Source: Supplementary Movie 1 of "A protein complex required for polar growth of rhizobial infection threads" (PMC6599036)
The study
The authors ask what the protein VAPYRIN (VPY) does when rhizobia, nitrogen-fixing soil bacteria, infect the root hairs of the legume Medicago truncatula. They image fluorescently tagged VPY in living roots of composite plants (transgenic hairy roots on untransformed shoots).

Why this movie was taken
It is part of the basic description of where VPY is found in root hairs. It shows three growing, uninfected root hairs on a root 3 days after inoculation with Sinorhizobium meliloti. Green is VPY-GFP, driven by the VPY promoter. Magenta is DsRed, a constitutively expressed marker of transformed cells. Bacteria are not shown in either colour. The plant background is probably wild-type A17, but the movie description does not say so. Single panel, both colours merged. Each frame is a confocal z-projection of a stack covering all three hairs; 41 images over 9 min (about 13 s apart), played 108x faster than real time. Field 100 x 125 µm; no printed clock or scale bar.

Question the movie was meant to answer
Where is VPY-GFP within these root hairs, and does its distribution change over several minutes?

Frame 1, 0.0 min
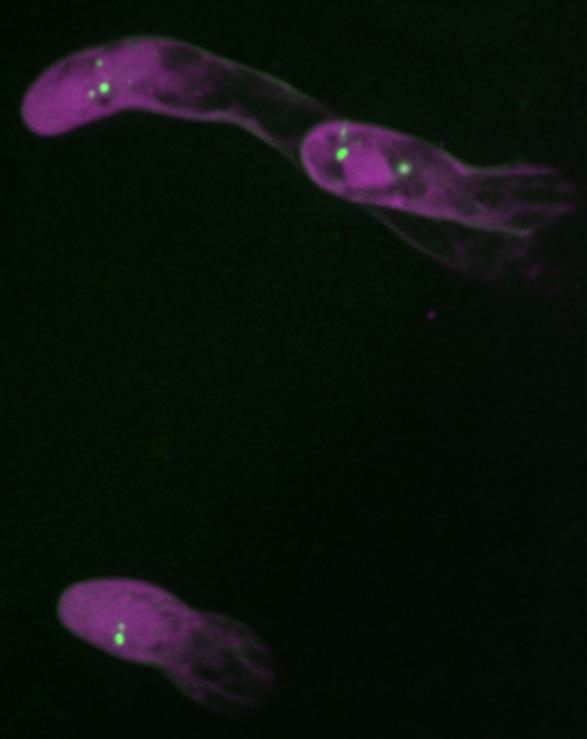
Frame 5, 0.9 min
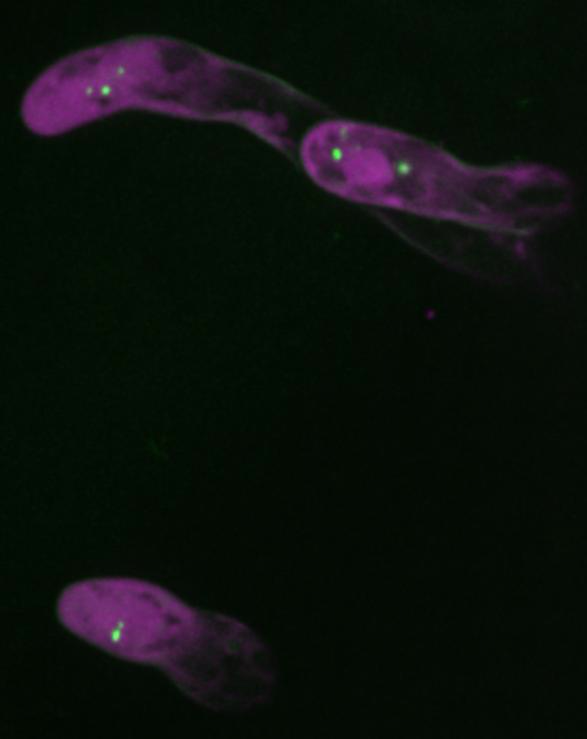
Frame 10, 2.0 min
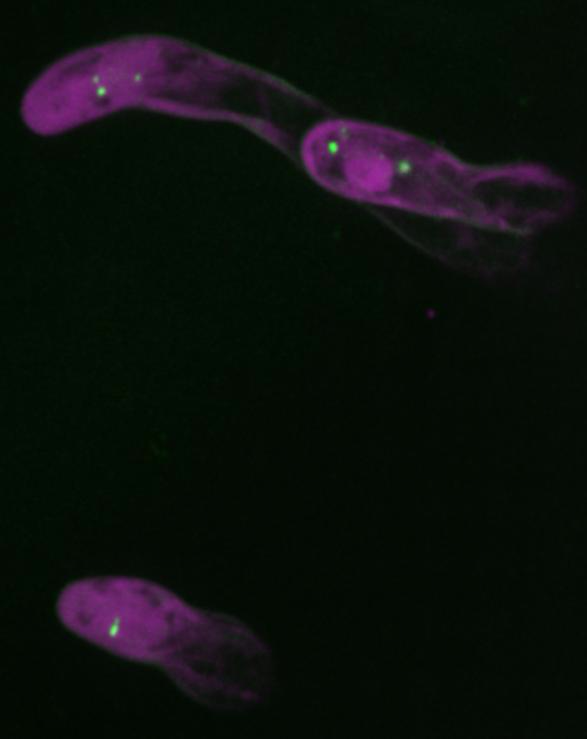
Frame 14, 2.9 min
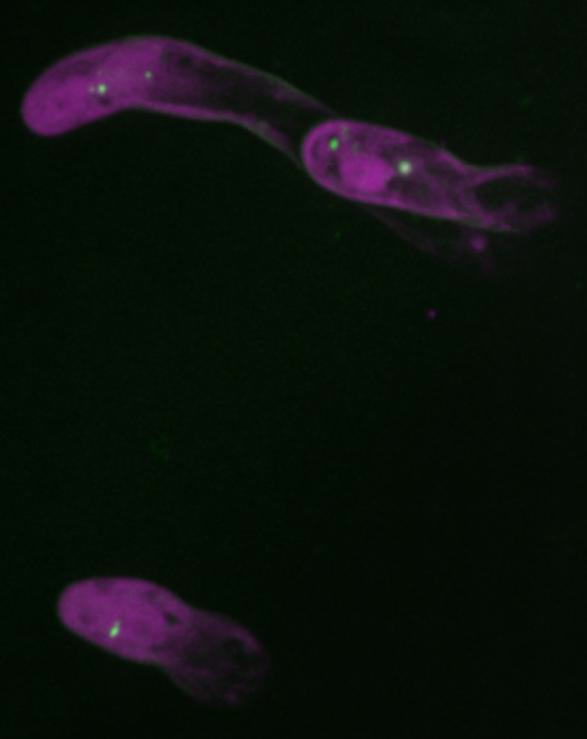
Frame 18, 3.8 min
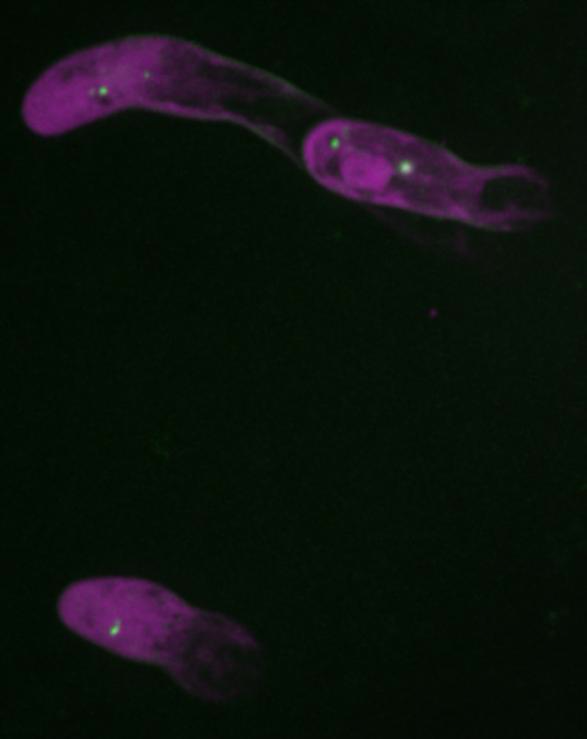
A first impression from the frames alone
One VPY body resists fading and also carries DsRed-channel signal, unlike the apical body of the same cell. Seen: this body stays bright for 9 min while the apical body, the longest hair's bright body and the lower pair dim. It also appears in the DsRed channel although the cytoplasm around it is DsRed-poor, so overlying cytoplasm does not easily explain the overlap. Established: plastid or vacuolar inclusions can autofluoresce across channels and bleach slowly, and GFP can convert to a red-emitting form under some redox and illumination conditions. Inference: it may be a different kind of object (autofluorescent inclusion, a plastid, or a larger condensate with internal reserves) or a site that refills with VPY. If it is not VPY, this hair has only one bright VPY body and the apparent arrangement on both sides of the nucleus fails.

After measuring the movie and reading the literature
One "VPY" spot is probably not VPY
One bright green spot in one of three filmed root hairs does not fade, also shows in the red channel and stays fixed to the hair while three other bright spots fade and move, so it is more likely a naturally fluorescent speck than the tagged protein, though this was not tested directly.

Limits first. This is one object in one hair of one movie. The tests that would name it (spectrum, depth, lifetime, bleaching recovery, a DsRed-only root) cannot be run on merged projections, and Movie 2 lacks the DsRed channel. One measurement also cuts against a tidy account: a fainter fixed spot near the same hair's tip carries red too, yet loses 74% of its green.

In this movie of three Medicago root hairs, VPY-GFP appears as bright dots. The dot on the base side of the middle hair's nucleus was reported to resist fading and to show in the DsRed channel. Both are true. It keeps 97% of its green, whereas 3 of 3 other bright bodies keep 27-42%, and clipping hides part of their loss. Its red excess is about half its green excess; in those three bodies it is at most a tenth, although they start brighter in green. Bleed-through is therefore excluded. Red is present in frame 1 and does not replace lost green, so conversion of GFP during filming is unlikely.

The dot is also fixed. It follows the outline of its own hair within about 0.4-0.6 px, while the apical and lower bodies wander by 2.5-4.3 px. Its agreement with an outside speck is mainly slow drift; single steps correlate only weakly. Fixed position fits a particle on or in the wall, or at the cell edge, but depth is unseen.

I infer a photostable autofluorescent particle, about 80% likely. Besides the fading tip spot, outline signal in this field loses 20-48% of its green, so photostability is a property of this particle and not of visible wall signal in general. An anchored, refilled VPY body (8%) would explain the green but not the red, and the cytoplasmic supply is itself dimming.

The paper does not comment on this dot. It calls puncta 'generally static', citing this movie; here one of the most static dots is the least likely to be VPY, while Fig. 5d-e and 8j show related puncta moving within minutes. The authors recognise autofluorescence elsewhere: Fig. 4o-q marks a structure visible in GFP, DsRed and CFP. Later work on this complex subtracts autofluorescence by lifetime, and bleaching rate is a known discriminator.

The consequence is small: the middle hair may have one bright VPY body and not a pair flanking the nucleus. The paper's conclusions rest on many other hairs. What remains is a caution for scoring puncta, not new biology.

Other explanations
1. GFP bleed-through into DsRed (<1%): tested, excluded; 3 of 3 other bright bodies, which start brighter in green, have red/green of 0.10 or less. 
2. Overlying DsRed cytoplasm (about 2%): a compact red spot concentric with the green within about 1 px for 41 frames while cytoplasm streams. 
3. Focus change cancelling the fading (about 2%): needs a smooth gain of about 2.5-fold over 9 min with constant width; not testable directly without z-slices. 
4. Continually refilled VPY body, or a condensate with reserves, anchored at the cell edge (about 8%): explains green only; needs extra DsRed-channel material, and the cytoplasmic green that would refill it also falls (44-52 to 23-28 displayed, background about 15). VPY bodies can carry red when red-tagged partners are expressed (Supplementary Fig. 7, Fig. 8d), but here the red is free DsRed. 
5. GFP converted to a red form (about 2%): red should rise as green falls; green does not fall. Conversion before frame 1 is not excluded. 
6. Plastid or other organelle (about 6%): expected to stream or follow the nucleus; it does neither in 9 min.

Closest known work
PMC6599036 (source, opened): nearest. Fig. 4o-q marks a multi-channel structure as auto-fluorescence in a root hair of the same tissue; differs: GFP-LIN plant, still image, no fading or motion. 
PMC9991063 (opened, passages): same VPY system; lifetime imaging subtracts autofluorescence (about 1 ns, ascribed to walls) from VPY-GFP; different test, no such dot in the passages read. 
PMC6558636 (opened, passages): VAPYRIN bodies mobile in petunia and tobacco, immobile in Arabidopsis; shows immobility is possible for a real body. 
PMC9373304 (opened, passages): separates probe from slower-bleaching autofluorescence in worms by bleaching rate; same logic, other organism. 
PMC7288016, PMC7405548, PMC4493561: search openings only, not opened. 
What is left as new: only the identification of this one dot in this movie as a probable non-VPY object; no new biology.

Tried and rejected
Bleed-through regression (slopes -0.05 to 0.07 in the other bodies, wide intervals; rear 0.30 with interval -0.11 to 0.95, uninformative). Wall drift by cross-correlation and nucleus tracking were too noisy to carry weight and were replaced by outline tracking; the long hair's edge is a poorer reference (SD 0.64-1.74 px). Trackers on second dots of the longest and lower hairs jumped to the brighter neighbour and were discarded; that on the longest hair's third dot (L3) may have jumped in frames 2-3. In the drift-corrected temporal minimum only the rear body is strong (green excess 119; next 27, the fading lower body; tip spot 18). My earlier statement that no other body exceeds red/green 0.11 was wrong as worded: it holds for the moving bodies, not for the fixed tip spot.

